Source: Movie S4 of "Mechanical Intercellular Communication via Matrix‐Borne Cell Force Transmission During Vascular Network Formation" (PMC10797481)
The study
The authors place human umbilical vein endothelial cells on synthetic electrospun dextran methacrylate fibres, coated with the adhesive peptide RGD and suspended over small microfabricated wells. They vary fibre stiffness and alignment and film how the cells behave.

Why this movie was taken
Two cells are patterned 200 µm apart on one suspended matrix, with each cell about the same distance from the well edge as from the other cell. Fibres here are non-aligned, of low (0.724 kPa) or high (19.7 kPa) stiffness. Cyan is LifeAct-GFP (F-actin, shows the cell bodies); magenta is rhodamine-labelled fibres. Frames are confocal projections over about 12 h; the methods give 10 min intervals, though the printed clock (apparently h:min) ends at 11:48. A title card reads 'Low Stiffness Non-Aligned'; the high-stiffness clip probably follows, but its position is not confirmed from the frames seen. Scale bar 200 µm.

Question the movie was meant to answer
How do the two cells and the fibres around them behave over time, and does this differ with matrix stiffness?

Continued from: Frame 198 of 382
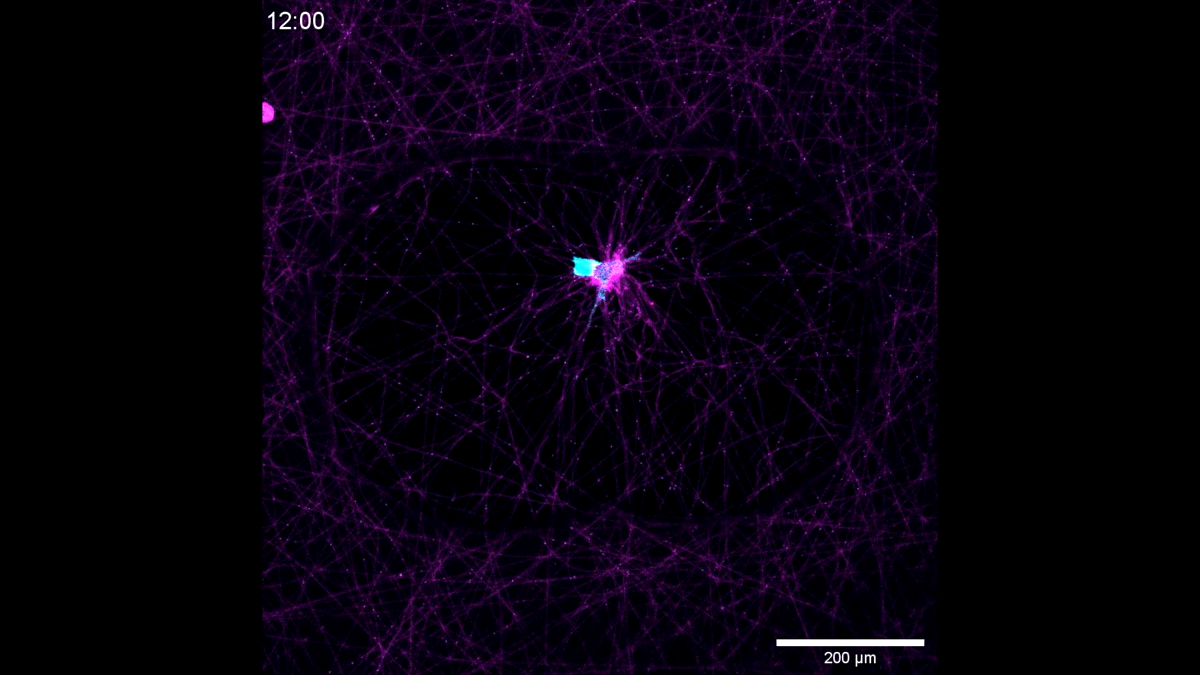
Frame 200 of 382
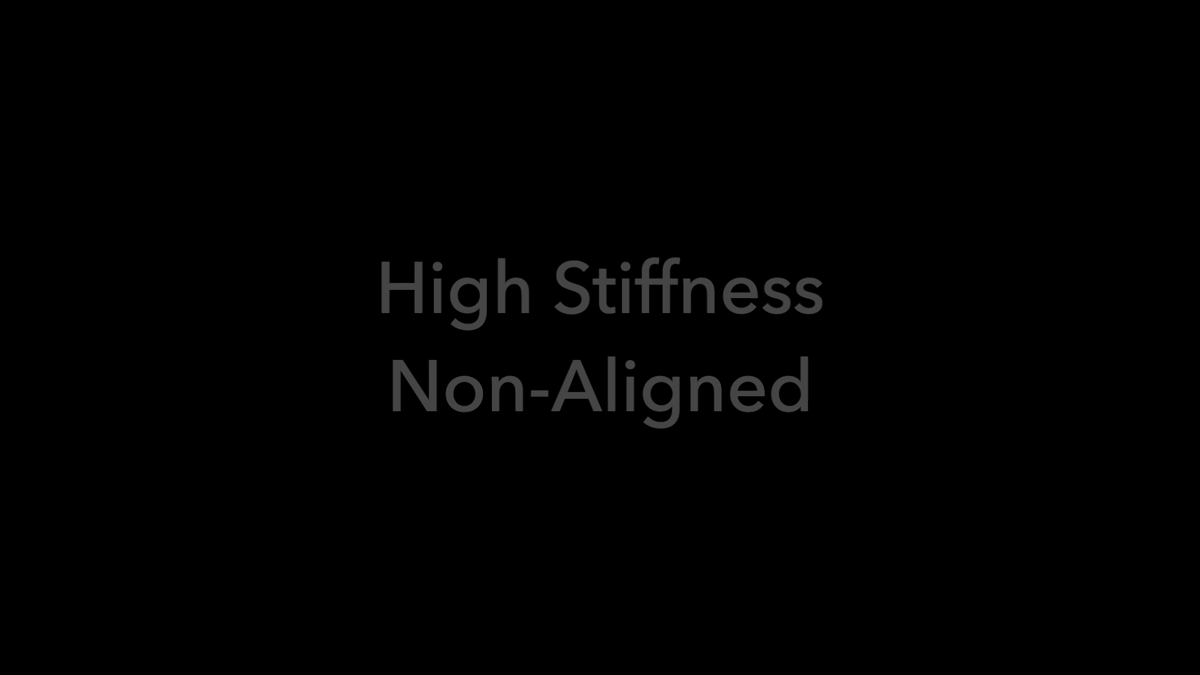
The low-stiffness pair is left at 12:00 still in contact, with soft fibres gathered around it, so whether that contact lasts is unknown. The title card now introduces a separate pair of endothelial cells on high-stiffness, non-aligned fibres (19.7 kPa, about 27-fold stiffer); no cell is visible yet.

For a similar myosin-driven pull, these fibres should bend and gather much less, so displacement around each cell should be smaller and shorter-ranged. Firmer resistance could instead strengthen adhesions and promote spreading, as in many adherent cells on stiff substrates. If the approach on soft fibres depended on recruitment and towing, this pair should stay apart or meet only by crawling. A diffusible cue should still be available here, so failure to approach would favour a mechanical explanation. It would not prove one, because stiffness can also change migration itself, and each clip follows a single pair.

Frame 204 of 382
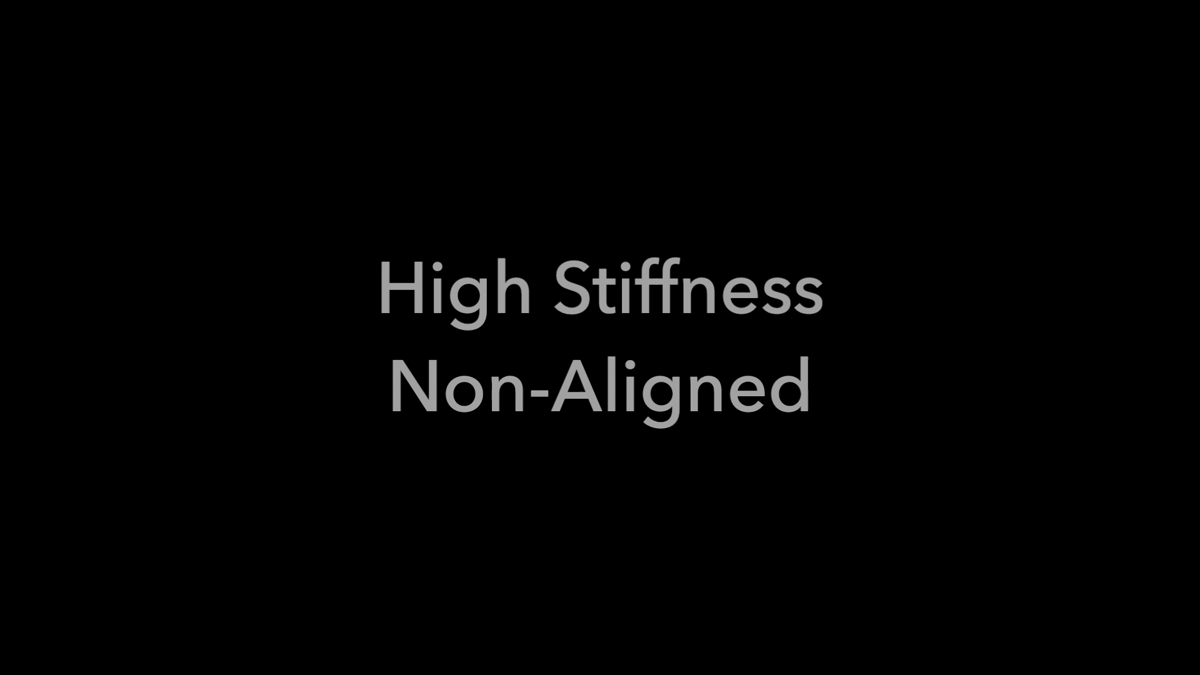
The endothelial cells on the stiff fibres (19.7 kPa) remain unseen, because the high-stiffness title card is only brightening, so no biological time has passed and the predictions of reduced fibre recruitment and approach are still untested.

The soft-matrix pair gives a timetable for comparison: about three hours nearly round, fibre gathering by roughly five hours, and convergence between about 06:20 and 08:40. In many adherent cells, stiff substrates help integrin adhesions mature under myosin load, so these cells might spread sooner, although the scarcity of fibres to grip could limit spreading at either stiffness. If they spread well yet the rhodamine-labelled fibres barely shift, weak attachment would be an unlikely reason for low recruitment, and fibre resistance a better one. If they stay round, poor adhesion or cell health would have to be considered first. The starting separation also matters, since a wider gap alone could delay contact.

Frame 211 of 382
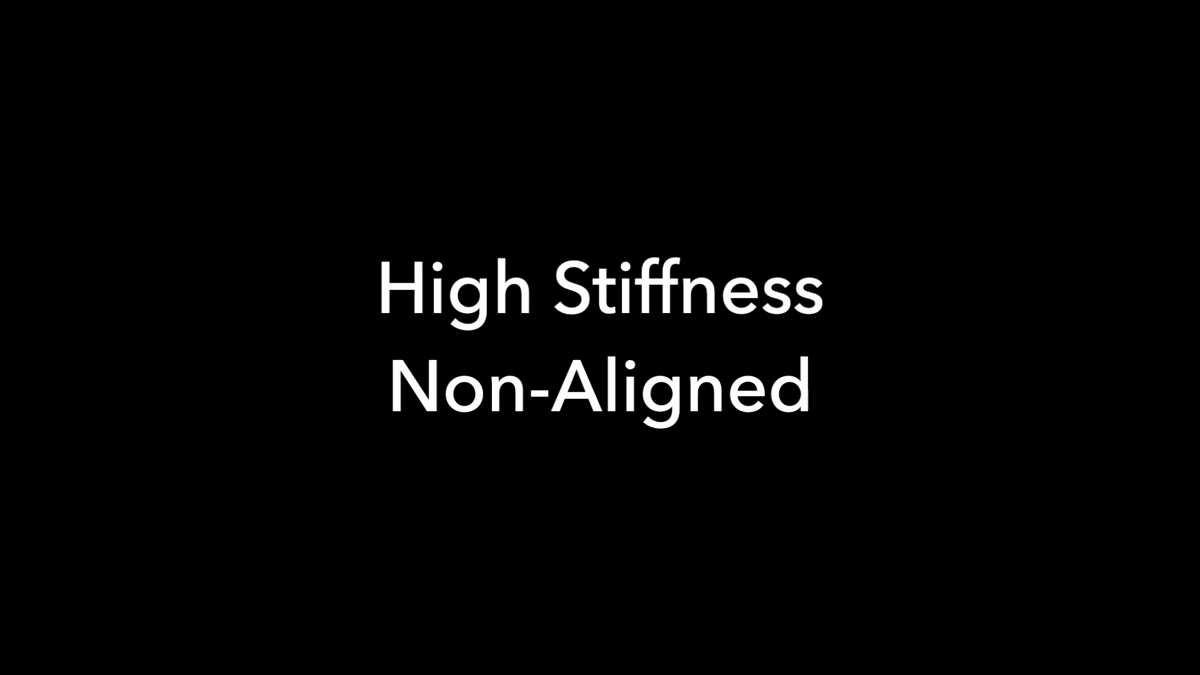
The endothelial cells on the stiff fibres (19.7 kPa) have still not been shown: the high-stiffness title card has only reached full brightness, so no biological time has passed and the comparison with the soft-matrix pair remains untested.

One point to settle before they appear is that small fibre displacement would not mean weak pulling or no mechanical signal. A stiff fibre can carry substantial tension while barely moving, so a partner could in principle feel force that the rhodamine label does not reveal. What the stiff mesh should limit is the gathering of fibres into a dense, converging track like the one the soft-matrix pair built. If these cells spread and crawl but ignore each other, loss of that recruited track, or of the towing that came with it, would be a plausible reason. If they still meet without visible fibre movement, guidance along existing fibres, a soluble cue or chance would need more weight.

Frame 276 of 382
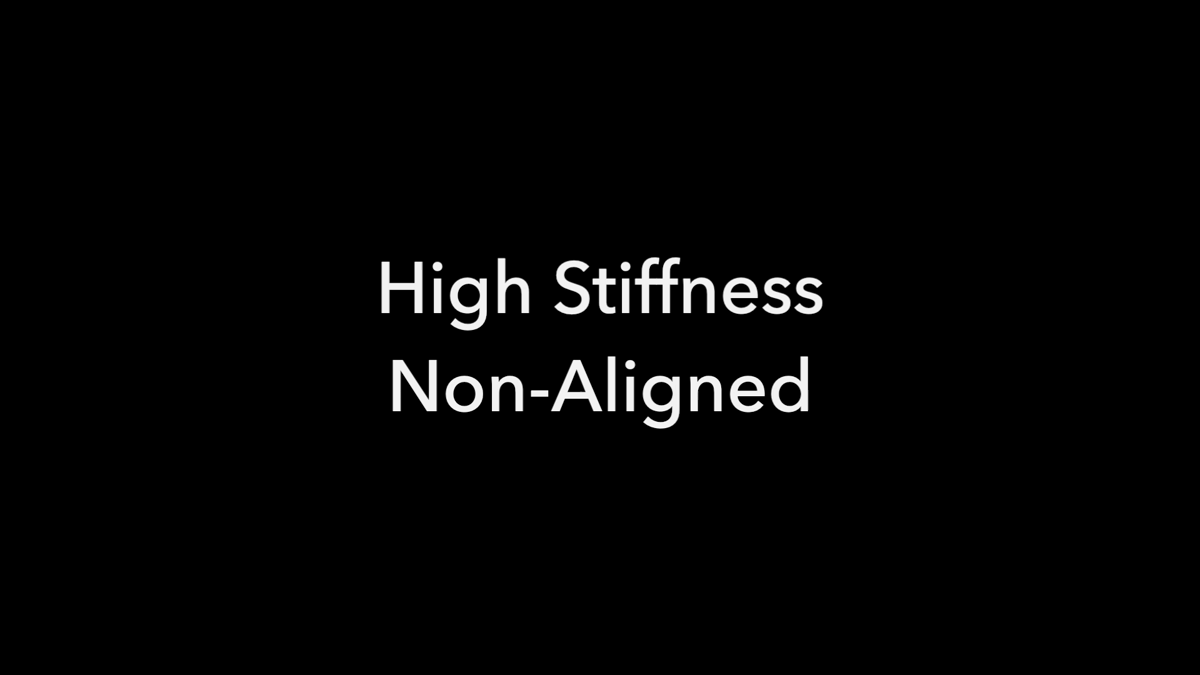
The endothelial cells on the stiff fibres (19.7 kPa) are still out of view, because the high-stiffness title card is only starting to dim. No biological time has passed, and the comparison with the soft-matrix pair remains untested.

The earlier expectation that stiff fibres might promote spreading needs a counterweight. In other work on dextran methacrylate fibre networks, cells on softer fibres gathered them, which raised the local density of RGD and supported adhesion and spreading, while stiff networks resisted this. These cells may therefore stay limited to the few fibres they first touch, and could spread less even though each fibre offers firmer resistance. Poor spreading alone would then not imply unhealthy cells. Thin F-actin protrusions that extend along fibres without drawing them in would suggest that the cells can adhere and protrude but are short of adhesive surface.

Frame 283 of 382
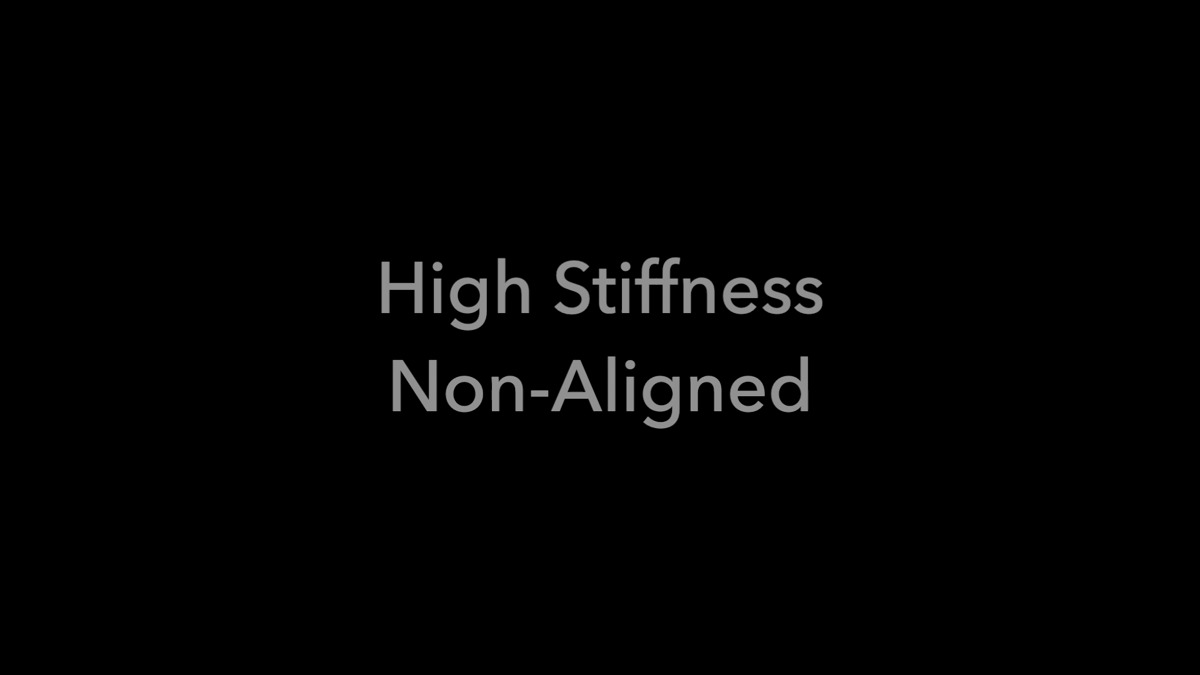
The endothelial cells on the stiff fibres (19.7 kPa) are still not in view, because the high-stiffness title card is only fading, so no biological time has passed and the comparison with the soft-matrix pair stays untested.

The stiff mesh may help with a question the soft one left open: whether the cells crawled or were towed. If stiff fibres hold their positions, their crossings can serve as landmarks. A cell that moves past them must be crawling, by making new adhesions ahead and releasing old ones behind, whereas a cell that moves together with its fibres is being carried by the mesh. Crawling on a few fibres would probably follow their existing directions, so in a non-aligned mesh these cells could migrate actively yet miss each other. Lack of contact would therefore not by itself show that they failed to sense one another.

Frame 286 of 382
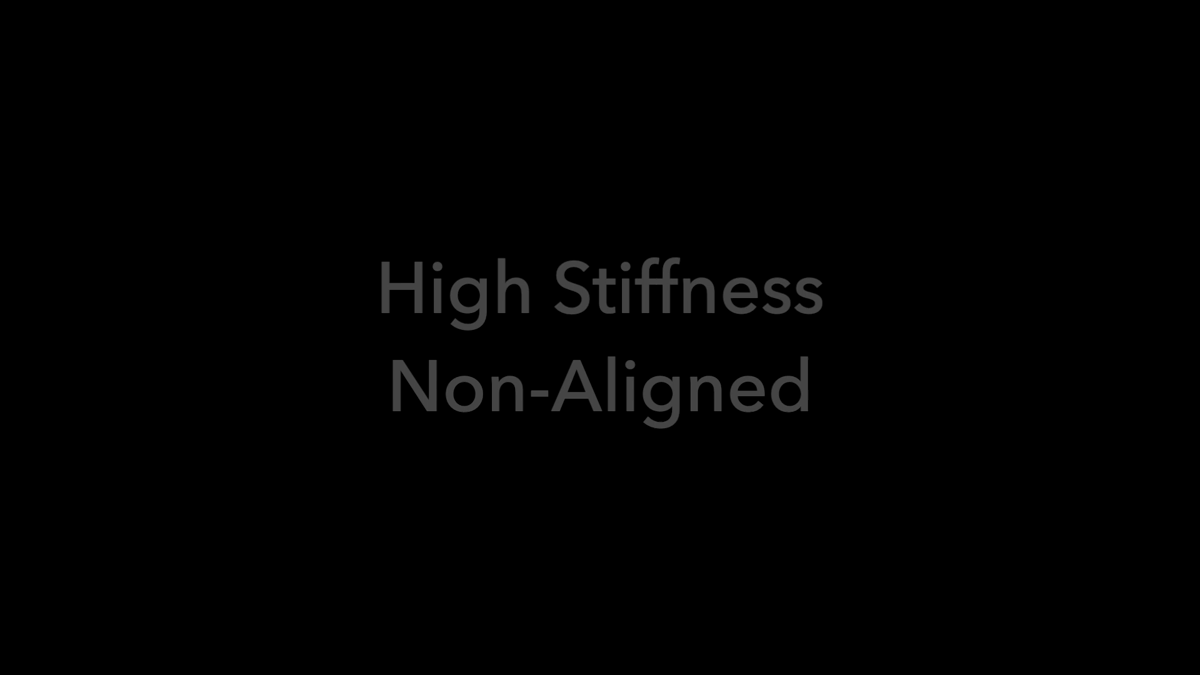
The endothelial cells on the stiff fibres (19.7 kPa) remain hidden because the high-stiffness title card is still fading. No biological time has passed, and the comparison with the soft-matrix pair is untested.

Single-fibre stiffness is not the only thing that decides how far a cell's pull travels. Slack fibres, or fibres poorly joined at their crossings, can swing or slide under myosin-driven load even when each one resists stretching, so the starting density and straightness of this mesh should be compared with the sparse, partly wavy soft mesh. Whole fibres shifting while keeping their shape would suggest loose connections, whereas fibres curving sharply toward a cell would show that its traction can bend even this stiffer material. A suspended mesh can also be pulled up or down, and a projection would hide much of that movement.

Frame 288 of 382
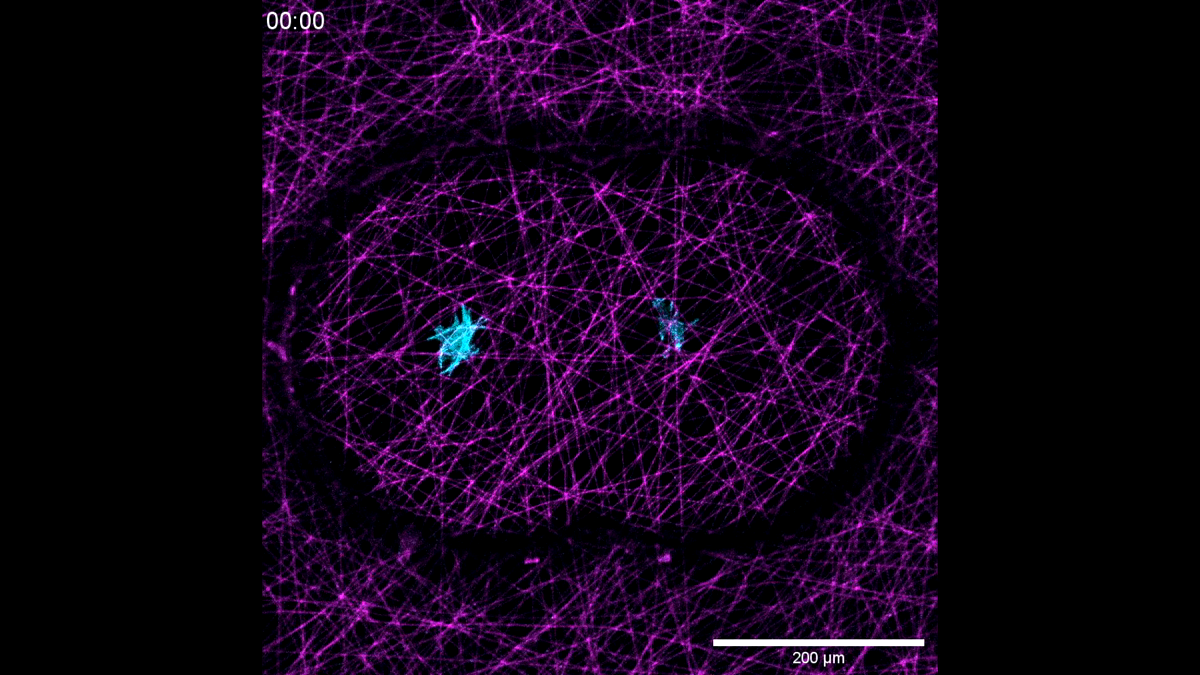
Both endothelial cells on the stiff fibres have already spread when this clip starts at 00:00. Each sends out several short F-actin spikes and spans roughly 60-70 µm, whereas the soft-matrix cells began rounded. They have evidently gripped the RGD-coated fibres, and F-actin streaks along fibre directions suggest that adhesions and actin are organised by the strands beneath. Faster spreading on firmer fibres could explain this: in this study's single-cell movie, a cell on stiff fibres began round and had spread within about 90 min. A longer time since seeding could explain it too, so the soft pair's timetable is not a safe comparison.

Despite this spreading, fibres pass both cells nearly straight, without the convergence expected from strong recruitment, though earlier pulling was not filmed. The view is closer in this clip, which makes the mesh look denser; per unit area it carries a similar length of fibre to the soft one. In earlier work, raising crosslinking stiffened such fibres without changing their starting density (PMC6327038). Fibre number is therefore unlikely to explain a difference, although tautness and fibre-to-fibre joins could still differ. The cells are about 205 µm apart, with no protrusion yet bridging the gap. The left-hand cell is nearer its side edge, at about 140 µm.

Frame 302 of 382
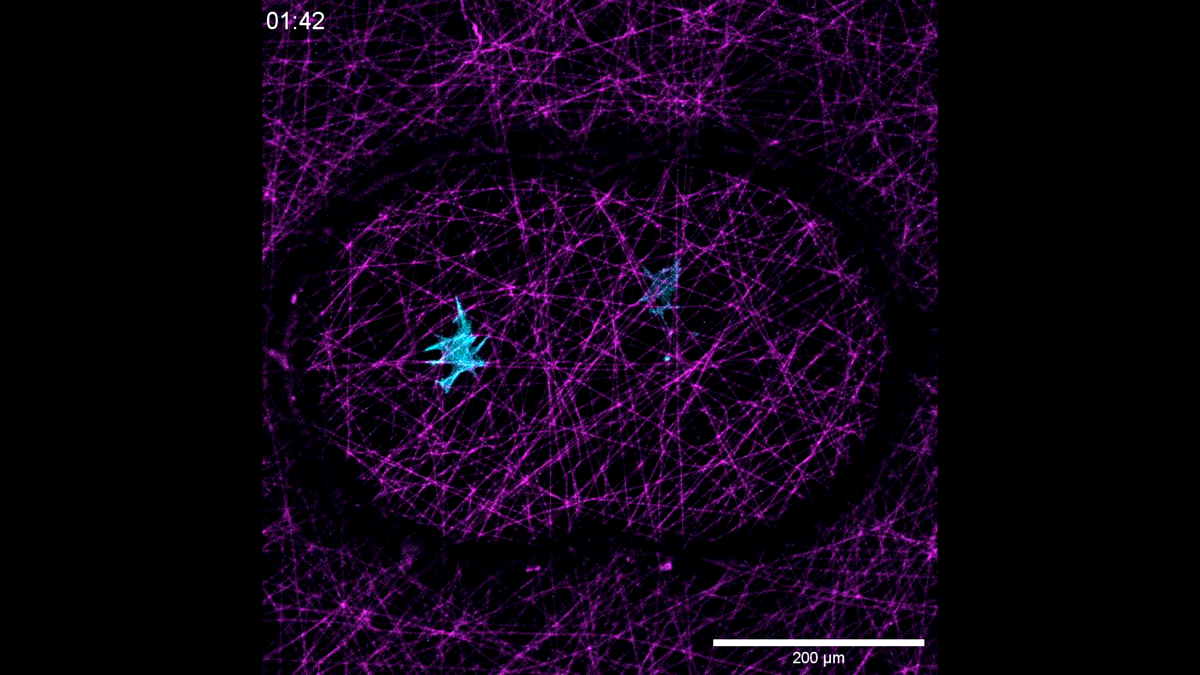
The right-hand endothelial cell crawls along the stiff fibres, whereas its partner stays anchored and only reshapes its protrusions. The right-hand cell extends an F-actin-rich front toward the upper well edge by 00:34 and stays stretched at 00:45. By 01:08 its rear has pulled in, leaving F-actin-positive fragments on the fibres, probably membrane torn off where integrin adhesions held. Allowing for a slight downward drift of the whole field, it moves roughly 45 µm, while nearby fibre crossings keep their arrangement. This is crawling rather than towing, with myosin II contraction probably freeing the rear.

The left-hand cell stays with its landmarks but swaps spikes along several fibre directions, including a long upward one by 01:31. It is clearly adherent, yet fibres show no obvious gathering around either cell, which fits resistance to bending, although a taut mesh could do the same. The pair remains about 200 µm apart, so migration is active but not yet directed toward the partner.

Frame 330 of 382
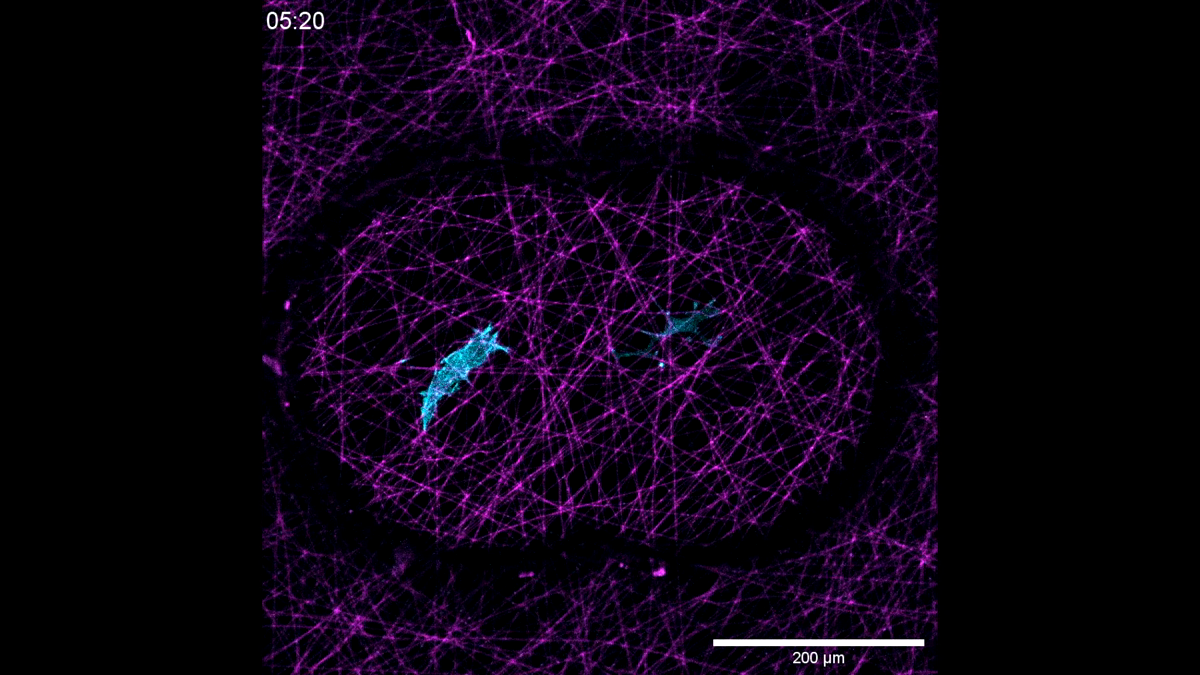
Both endothelial cells remodel continuously on the stiff mesh, but neither keeps any ground gained toward its partner. The left-hand cell switches from star-shaped to polarised: its radial spikes withdraw after 02:51, leaving an F-actin fragment on the fibre toward the near edge. It becomes a spindle by 04:11, then pivots onto a diagonal, reaching about 130 µm long at 05:20. Probably only adhesions at its two ends persist, with myosin II tension straightening the body between them.

The right-hand cell reverses course. It stretches along a diagonal fibre path at 02:17, then crawls back past the crossings toward the fragment it shed earlier, shifting roughly 40 µm net of drift. By 05:20 its body lies farther from its partner, trailing a thin process toward the gap that could be a retraction tail or a probe.

The separation dips from about 210 to 190 µm near 03:14 as the right-hand cell turns back, then widens to about 225 µm by 05:20. Net of the field's drift, fibres stay within about 1-2 µm of where they began, even beside the cells, whereas the soft mesh moved by tens of micrometres, so strong spreading without recruitment favours fibre resistance over weak attachment. The reversal looks more like fibre-guided wandering than attraction.

